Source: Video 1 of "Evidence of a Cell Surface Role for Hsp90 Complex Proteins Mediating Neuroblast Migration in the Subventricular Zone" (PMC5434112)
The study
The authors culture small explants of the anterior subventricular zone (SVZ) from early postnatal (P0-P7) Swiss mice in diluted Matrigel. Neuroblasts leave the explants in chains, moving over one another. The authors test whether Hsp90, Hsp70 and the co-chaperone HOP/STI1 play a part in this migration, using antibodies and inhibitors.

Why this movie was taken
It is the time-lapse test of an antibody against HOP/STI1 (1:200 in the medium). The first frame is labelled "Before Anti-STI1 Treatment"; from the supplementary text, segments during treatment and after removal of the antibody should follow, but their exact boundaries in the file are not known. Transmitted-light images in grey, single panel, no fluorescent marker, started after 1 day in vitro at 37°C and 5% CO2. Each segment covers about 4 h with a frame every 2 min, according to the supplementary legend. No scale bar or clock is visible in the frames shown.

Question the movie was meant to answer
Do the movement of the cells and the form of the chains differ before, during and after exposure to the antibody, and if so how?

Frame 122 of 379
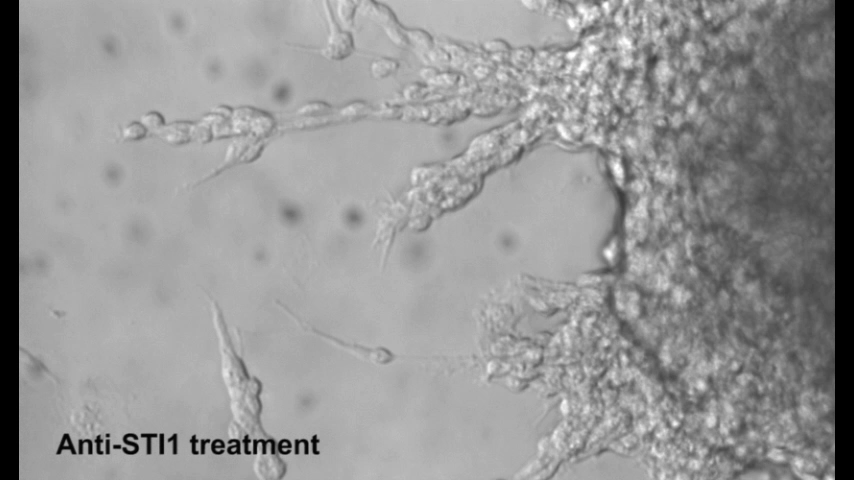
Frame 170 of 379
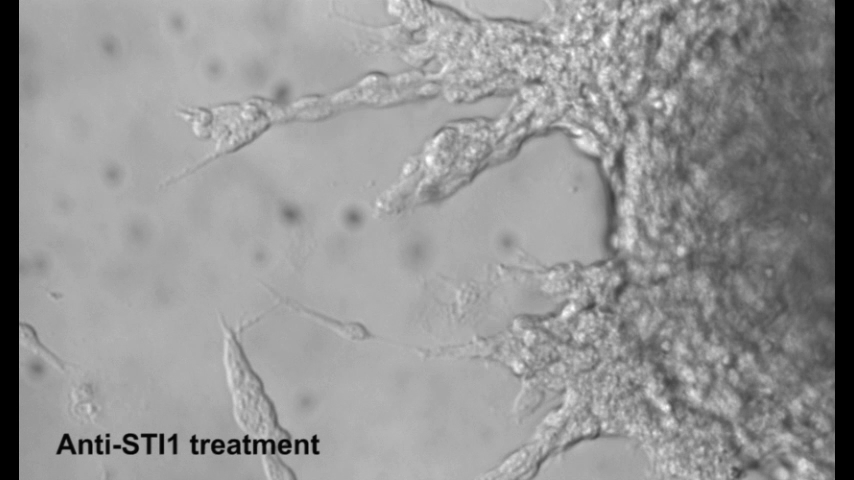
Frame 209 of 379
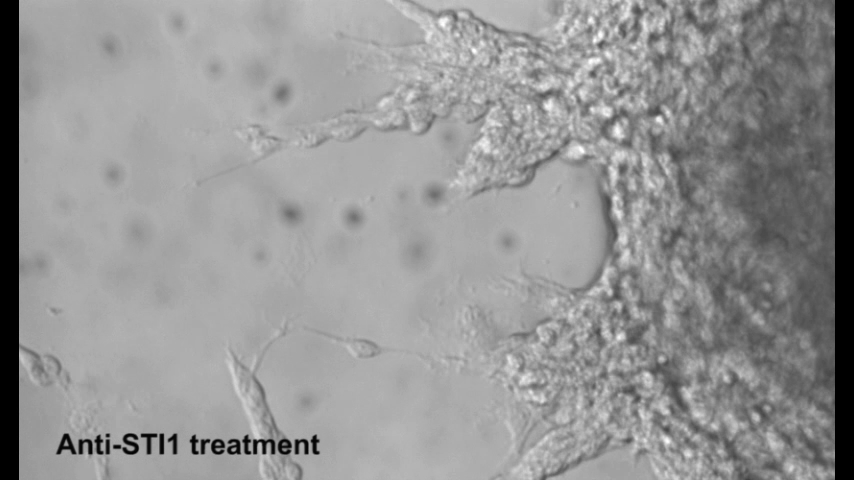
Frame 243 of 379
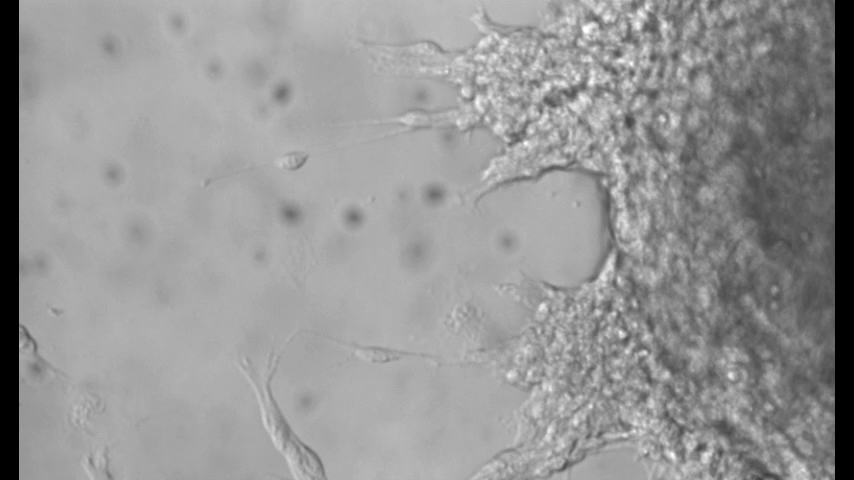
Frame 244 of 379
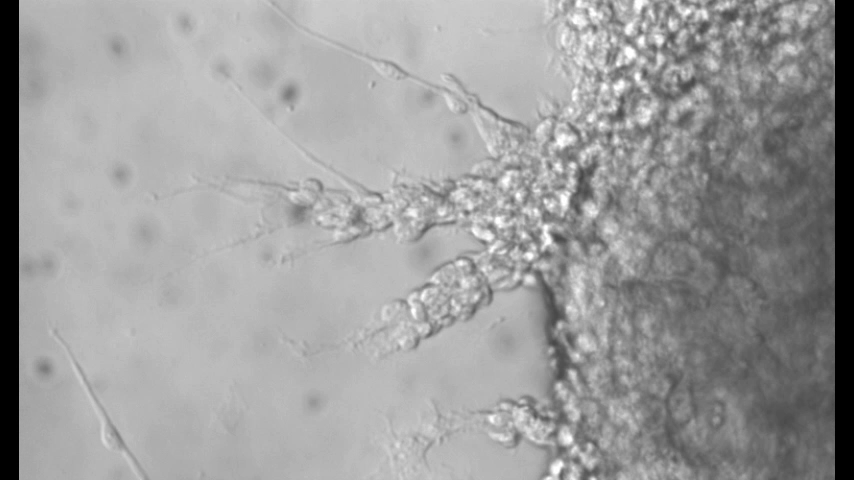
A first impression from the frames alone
Delayed, dewetting-like retreat: under antibody, chains withdraw and fuse into a compact mass while cells stay motile and cohesive. Frames show the main tip nearly stationary for about 75 min under the antibody label. It then withdraws, followed by the upper branch and lower chain, and their roots merge into one rounded mass with fine threads left in the Matrigel. It is known that outgrowth form depends on the balance of cell-cell cohesion, contraction and cell-matrix anchorage. Inference: the balance shifts toward cohesion, or away from anchorage and protrusion, rather than cells arresting or scattering. The delay suggests gradual loss of a supply, signal or adhesion, not acute block. It is one explant, with no irrelevant antibody and a large untreated retraction earlier.

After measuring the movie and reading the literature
Chains slow down first, then collapse into explant
In one filmed explant, young neurons slid past one another at roughly half their earlier speed in the first frames under an antibody against STI1, and about 80 minutes later their chains pulled back and merged into a lump; the source paper already describes and pictures this.

Neuroblasts leaving an SVZ explant crawl over one another in chains. The first reader saw these chains hold for over an hour under an antibody to STI1, then withdraw and fuse, and read this as delayed dewetting with cells still motile.

What cannot be tested comes first. There is one explant and one exposure, no film of an irrelevant antibody or plain medium change, and no test of adhesion or contraction. Cause and mechanism are therefore inferred.

The withdrawal is real. No frames repeat and the background does not drift within segments. The main tip stays at x~108-127 px in frames 122-162, then moves back in steps to 367 by frame 242. Three of three upper structures withdraw and their area falls by 44%, leaving threads and a lone cell. The lower lobe shows no net loss.

The motility claim needs correcting. With regional motion removed, sliding is about 0.75-0.8 px per frame in the first antibody frames against 1.5-1.6 before, stays near that level, and is 1.2-1.3 after removal. So some effect is present early and only the collapse is late; the lag does not by itself favour slow loss of a supply. Against a clean arrest, the noise floor is 0.5-0.6 px, contrast is lower under antibody, and raw flow and texture correlation at frame 210 are back at the earlier level during the fastest retreat. The halving is approximate; its direction agrees with the paper's manual tracks.

Retreat is not peculiar to the antibody. Before treatment, chains in the same explant retreat, fold and merge. Of three other movies, only geldanamycin seems by eye to draw in to a lump, and the whole-frame area measure does not support it. Anti-Hsp90 and VER155008 do not clearly collapse.

The paper already reports the finding. Figure 4A-D is this movie, starting at 78 min, when the tip begins to go back, and ending with the compact mass at 242 min. The text says movement was abolished, chains became compact and 'eventually' collapsed, puts the slowing within 30 min, and cites similar behaviour with an antibody against 9-O-acetyl GD3. Figure 3C gives the irrelevant-IgG control for halo size. Models in which traction competes with contractility exist already.

What is left is the order of events in one explant: slower sliding first, collective collapse later. That fits cohesion outlasting outward drive or anchorage, but does not show it. The finding is scored low.

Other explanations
1. Spontaneous chain loss. For: large untreated retreats in frames 1-91. Against: main and upper chains persist before treatment, whereas 3 of 3 upper structures collapse under antibody; IgG-controlled halo data. About 0.2.

2. Medium change or cooling. For: the field is re-framed at 122 and speed is lower at once; no filmed control. Against: reversion also needed removal of the antibody, yet local speed is higher; controls in the halo assay had medium replaced. About 0.1.

3. Gradual depletion with no early effect (first reader's reading). Against: sliding is already slow at 122; the paper puts the slowing within 30 min. About 0.1. A slow second step, such as loss of adhesion after the early slowing, is not excluded.

4. Imaging artefact. Stage drift or splicing as the cause of the retreat: under 0.03. Lower contrast as part of the apparent slowing: likely to some degree, but reversion has the highest contrast and an intermediate speed. The chain system also sways about 20-30 px up then down around frame 175, unexplained.

5. Antibody cross-linking of surface cells rather than loss of STI1 function. Not tested by the film. Geldanamycin's similar look weighs only mildly against. About 0.25, overlapping the best account.

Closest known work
PMC5434112 (opened) is the nearest: same movie, same collapse, compaction, slowing and partial reversal. Left over: only the tip-against-time curve, the separation of early slowing from late withdrawal, and the mechanical reading, which is untested.

Miyakoshi et al. 2012 (not found in searches, not opened; as described in PMC5434112): antibody against 9-O-acetyl GD3 gives clustering, less mobility, indistinct cells and chains drawn back to the explant. Same behaviour, different antigen.

PMC8786814 (opened in passages): active wetting model in which traction against contractility decides whether a cohesive tissue spreads or retracts; same concept, theory for monolayers.

PMC4333314 (opened in passages): blocking the endogenous electrical field stops SVZ chain migration but cells leave singly, a different outcome.

PMC12229862 (opened in passages): Rnd3 loss and RhoA/ROCK in SVZ neuroblasts; no antibody-driven chain collapse in the passages read.

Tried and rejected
Mask-based tip tracking of the lower chain was contaminated by a background speck near x=330, so vertical profiles were used instead. A connected-component main tip was noisy (breaks at frames 138, 150, 190). Template matching between segments gave inconsistent offsets (0.45-0.73), so positions were compared only within segments. Inter-frame correlation in the other movies showed no clear step at treatment, but includes the explant body, so it is not a test of chains; it therefore neither repeats nor refutes the early slowing. The first flow call (20) returned nothing and was rerun as a check. A rise of local motility during the retreat was seen in raw flow but not after regional motion was removed; because that filter can also remove real cell movement, it is unlikely rather than excluded. A chain-only speed test in Videos 2-4 was not run, as the call limit was reached.

